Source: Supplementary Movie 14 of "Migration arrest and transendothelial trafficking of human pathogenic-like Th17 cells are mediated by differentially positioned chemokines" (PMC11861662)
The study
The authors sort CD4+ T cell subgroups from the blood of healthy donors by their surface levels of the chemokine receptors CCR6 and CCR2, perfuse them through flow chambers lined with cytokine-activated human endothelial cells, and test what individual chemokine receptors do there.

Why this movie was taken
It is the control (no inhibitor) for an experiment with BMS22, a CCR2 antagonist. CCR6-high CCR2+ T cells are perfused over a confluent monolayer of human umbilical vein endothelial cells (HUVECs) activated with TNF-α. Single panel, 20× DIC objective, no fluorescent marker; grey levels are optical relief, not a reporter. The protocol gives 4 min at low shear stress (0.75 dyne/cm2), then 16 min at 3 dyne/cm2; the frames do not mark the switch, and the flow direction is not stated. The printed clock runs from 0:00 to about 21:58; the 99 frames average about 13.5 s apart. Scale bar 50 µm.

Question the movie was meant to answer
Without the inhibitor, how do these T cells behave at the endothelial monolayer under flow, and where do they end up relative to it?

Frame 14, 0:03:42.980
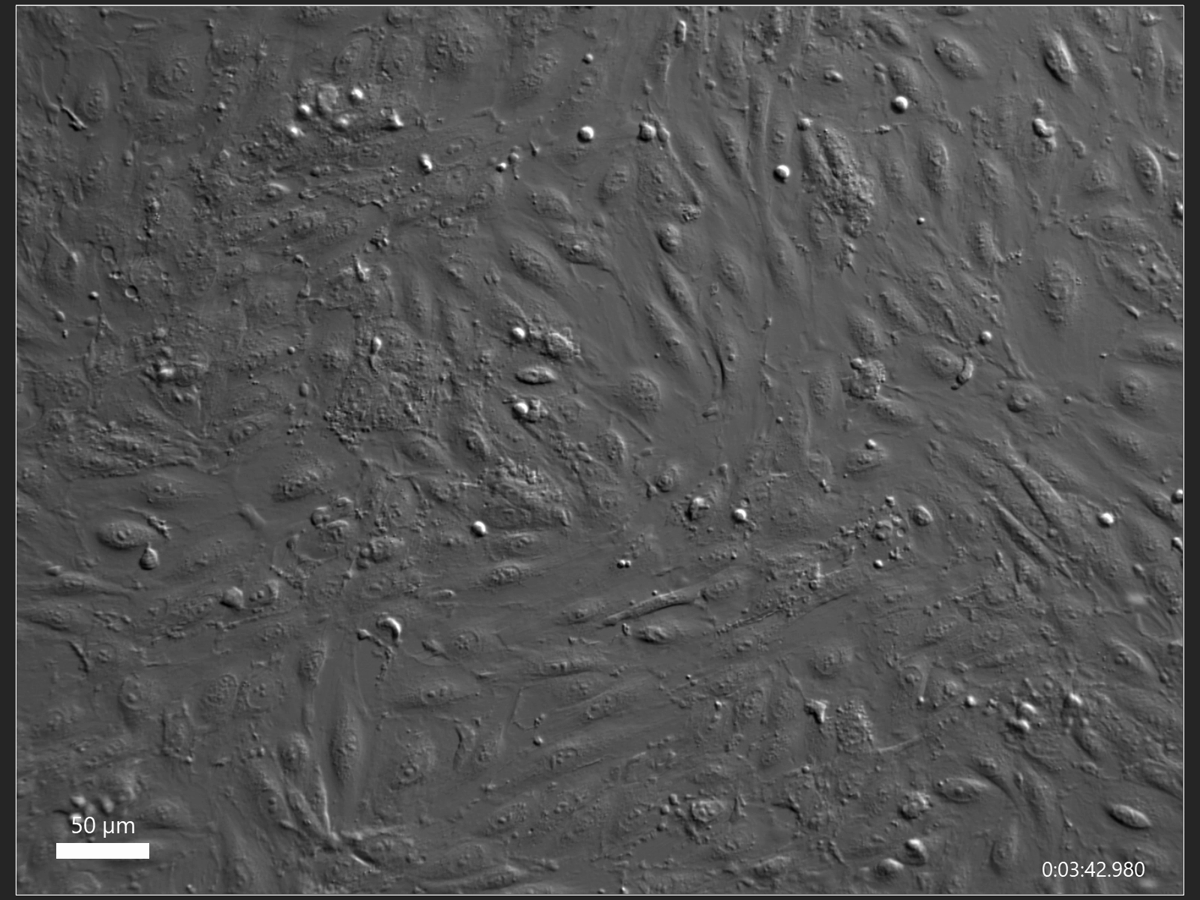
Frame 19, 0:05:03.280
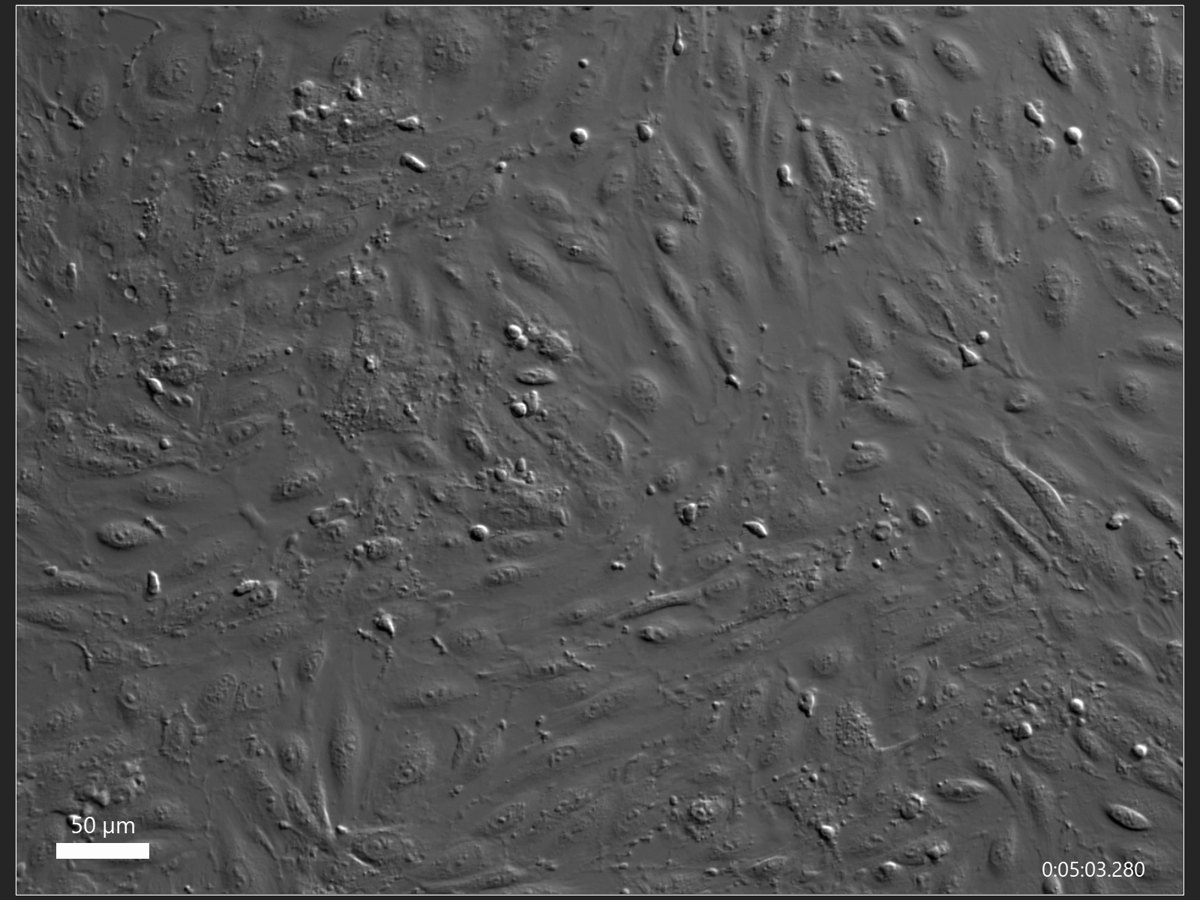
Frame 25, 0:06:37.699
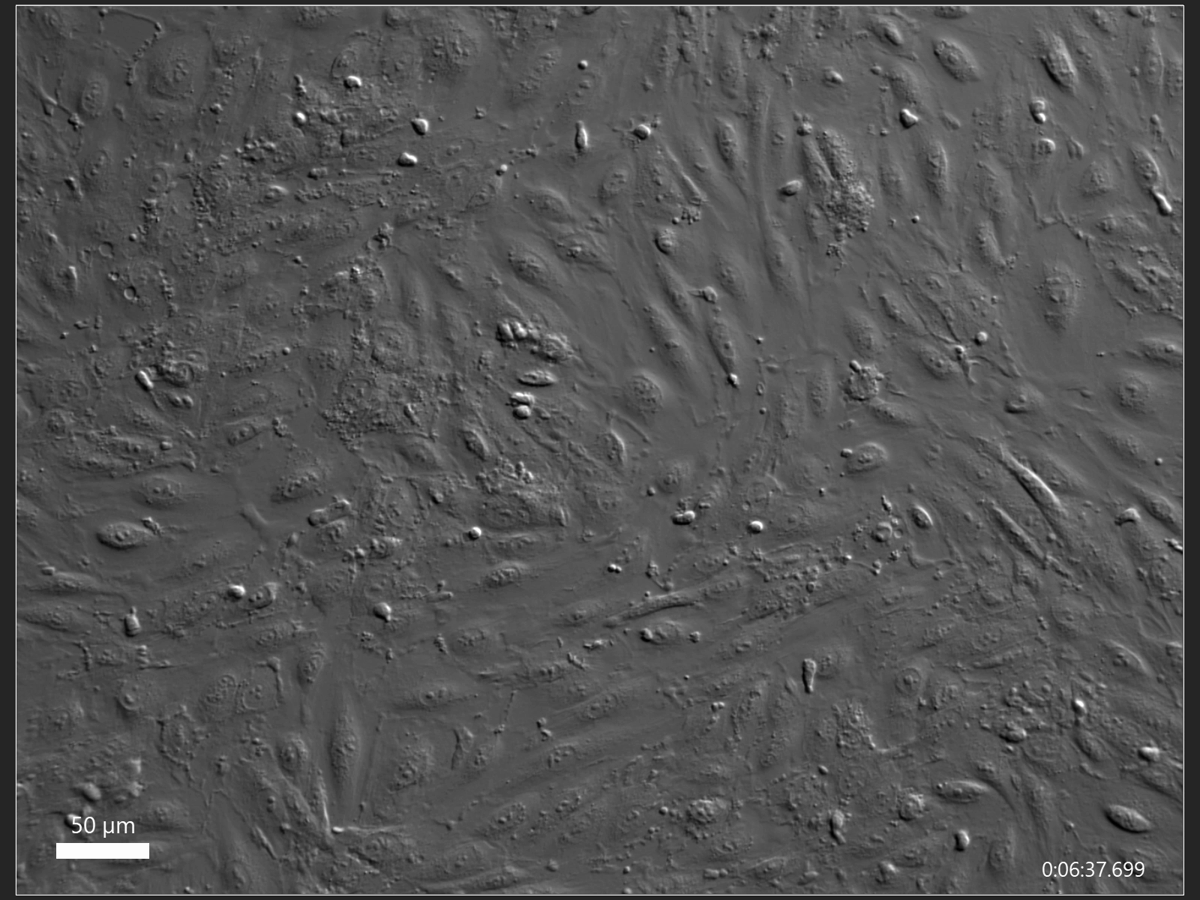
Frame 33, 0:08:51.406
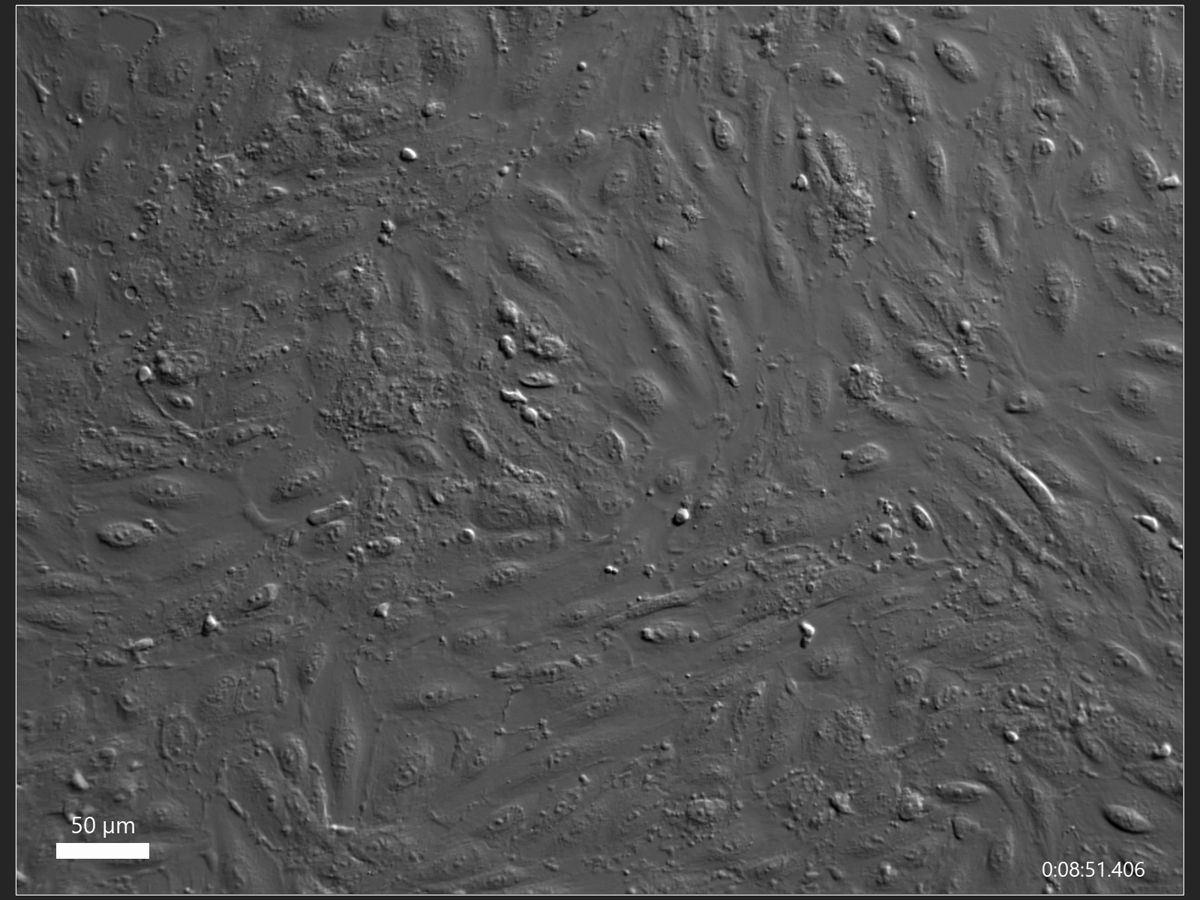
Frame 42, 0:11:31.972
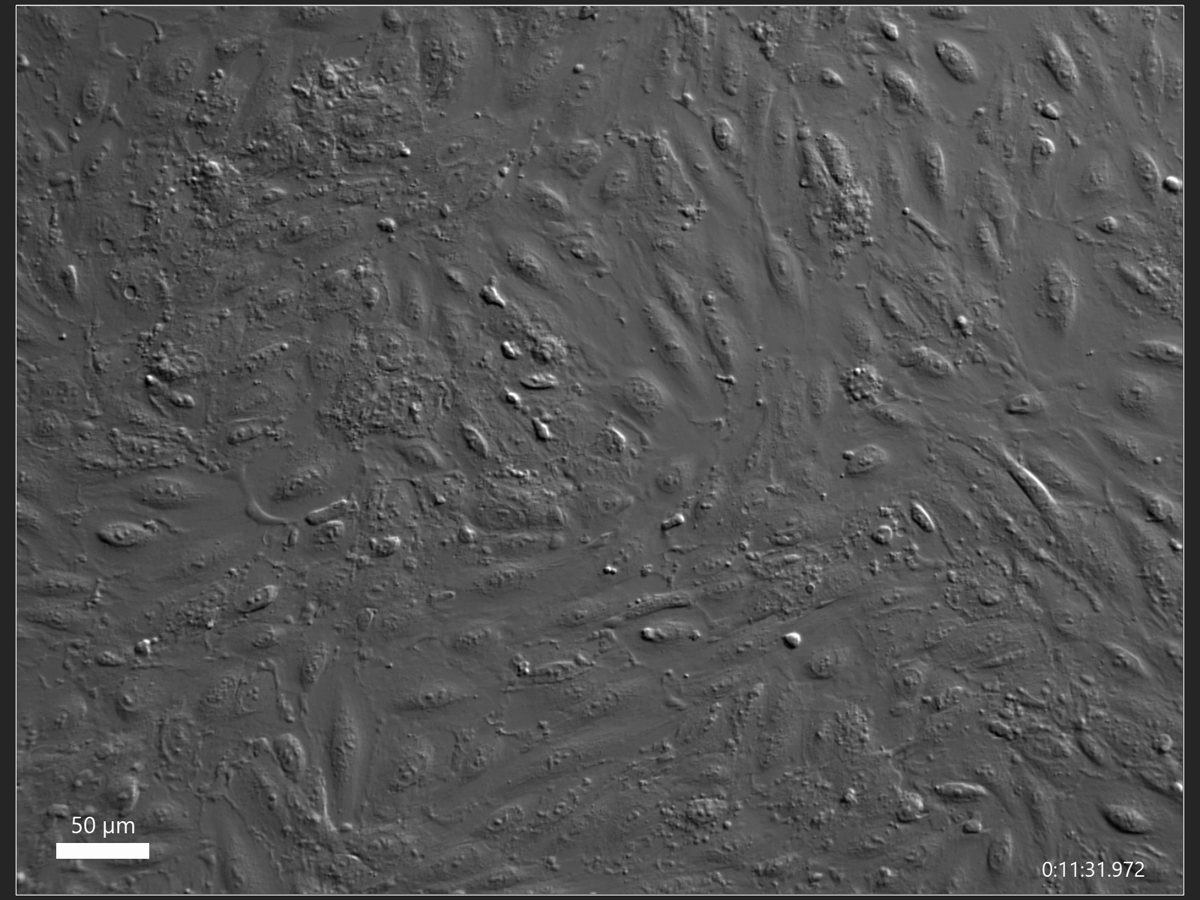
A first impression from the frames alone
A low body emerges on the endothelium, rounds into a raised ball, then becomes a string of beads along the nucleus. No round cell is evident there at 5:19. A low granular body is visible at 6:06, a knobbed crescent at 6:37-6:53, a bright raised ball at 7:40, then two or more beads at 8:15 and a row along the nucleus through about 10:00, ending as a small ring-like spot near 11:30-12:24. The order low, raised, beaded is the reverse of the usual draining. By the scale bar it lies too far from the wedge cell to be its front within that time at the crawling speeds measured here, so if this is note 4's crescent, that pairing is doubtful. Possibilities: a T cell surfacing from beneath and crossing again, a T cell fragmenting, or endothelial blebbing. None is established.

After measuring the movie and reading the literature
Bulges take turns swelling beside an endothelial nucleus
At one spot in one movie, a ruffled patch on an endothelial cell swells into a ball as large as a T cell, sinks while two neighbouring bulges swell, then swells again, which looks more like blebbing of the endothelial cell than a T cell coming back up, although nothing is labelled and this is not proven.

First, the limits. This is one spot in one unlabelled movie. Which cell the bulges belong to, their height and their trigger cannot be tested here.

The question behind the movie is whether T cells cross the endothelium and stay below. At the upper end of one endothelial nucleus something seems to run the other way: a low body becomes a ball, then beads. The pixels confirm that order but change its start and end. The spot is not empty beforehand: a low granular dome is there in the first frame, and a ruffled patch stays within a few micrometres. From 5:35 it thickens; from 7:25 to 8:16 it is a smooth ball. As it sinks, two bulges nearer the nucleus swell at fixed positions. As these subside, a second dome rises at the first spot (11:32-12:59), flattens into the endothelial surface and leaves a reversed-contrast spot that stays in place to the last frame. Outer and inner bulges alternate, r = -0.92, but their sum is not constant, so transfer between them is not shown. Drift and splices do not explain it.

Where does it come from? Nothing bright crawls in during frames 12-30, and the rise is gradual, so it did not land whole. The wedge-shaped T cell 45 um away hardly changes in relief while the ball grows, which supports the first reader's doubt about that pairing. Two explanations remain. I favour endothelial blebbing, about 58%: early activity, fixed places, times near the 30 s expansion and 2 min retraction published for endothelial blebs, and a model in which one retracting bleb may start another. Against it, the ball matches a T cell in size, thickness and polarity. A T cell already beneath that surfaces and sinks again keeps about 27%.

I then asked whether it repeats. A detector that does catch this event gave 36 candidates here, 29 in the BMS22 movie and 2 in the pertussis-toxin movie. By eye, the alternating sequence occurs only at this spot. Looser ball-or-bead events appear at two of the other 35 candidates here and one of 29 with BMS22; earlier searches add one in each movie. Many other candidates are T cells, which weakens the case and lowered my figure.

The paper scores rolling, arrest and crossing by stepwise darkening; the text searched and Figs. 4, 7 and 8 show nothing of this. Endothelial blebs are well known, so at most this is a new case of a known kind. If right, an endothelial bulge can look like a T cell in unlabelled DIC.

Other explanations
(a) A T cell already beneath surfaces at U, squeezes along and sinks again, about 27%. For: size, thickness and polarity match; alternation could be one body in a path with constrictions; most bright transients here are T cells. Against: activity in frame 1, no T cell seen going under nearby (a T cell beneath is low-contrast, so this is weak), spot left in place.
(b) Front of the wedge cell, about 3%. Its dipole falls only 48 to 46 in frames 20-28 while U gains about 47. At the 95th-percentile body speed, 12.7 um/min, 45 um needs about 3.6 min; the patch is growing 1.3-2.4 min after docking. For: the wedge changes shape at frame 32 as U sinks, unexplained.
(c) Fragmenting or dying T cell or endothelial cell, about 8%. Against: bulges are reabsorbed, nucleus and nucleolus persist.
(d) Focus, drift or splice artefact, about 1%.
(e) Ruffling with macropinocytosis as the main process, about 3%.

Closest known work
Nearest: PMC7339229 (opened, passages): live human endothelial cells bleb, about 30 s out and 2 min back. Same kind and similar times; differs in being drug-induced and in most cells. PMC4632591 (opened, passages): model in which a contracting bleb may start a secondary bleb; fits the alternation, but theory and not endothelial. PMC7603353 (opened, passages): flow-dependent endothelial blebs in vivo, ectopic with Marcksl1 overexpression. PMC5810271 (opened, passages): DIC plus IRM of T cells under endothelium in flow; they are flattened and slower, and 11 of 40 withdrew pseudopods to the apical side; bears on the T-cell rival. PMC5562711 (abstract only): non-apoptotic ROCK-1-linked retinal vessel blebbing. Left as new, if the reading holds: one unprompted example of large alternating bulges on TNF-activated HUVECs in a T-cell flow assay, of a size that could be mistaken for a T cell.

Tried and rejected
Template tracking of the reversed spot drifted onto a ringing artefact; drift-corrected frames read by eye are used instead. Volume conservation among the bulges failed. The first onset detector missed the main event, so its empty results in Movies 9 and 1 are not negatives. The second detector catches the main event but mostly finds T cells. Totals differ by rounding at the cut-off: 35 and 26 in a check, 36 and 29 in a check. Movie 9's printed clock runs backwards after frame 67, so later frames were left out of the second count.

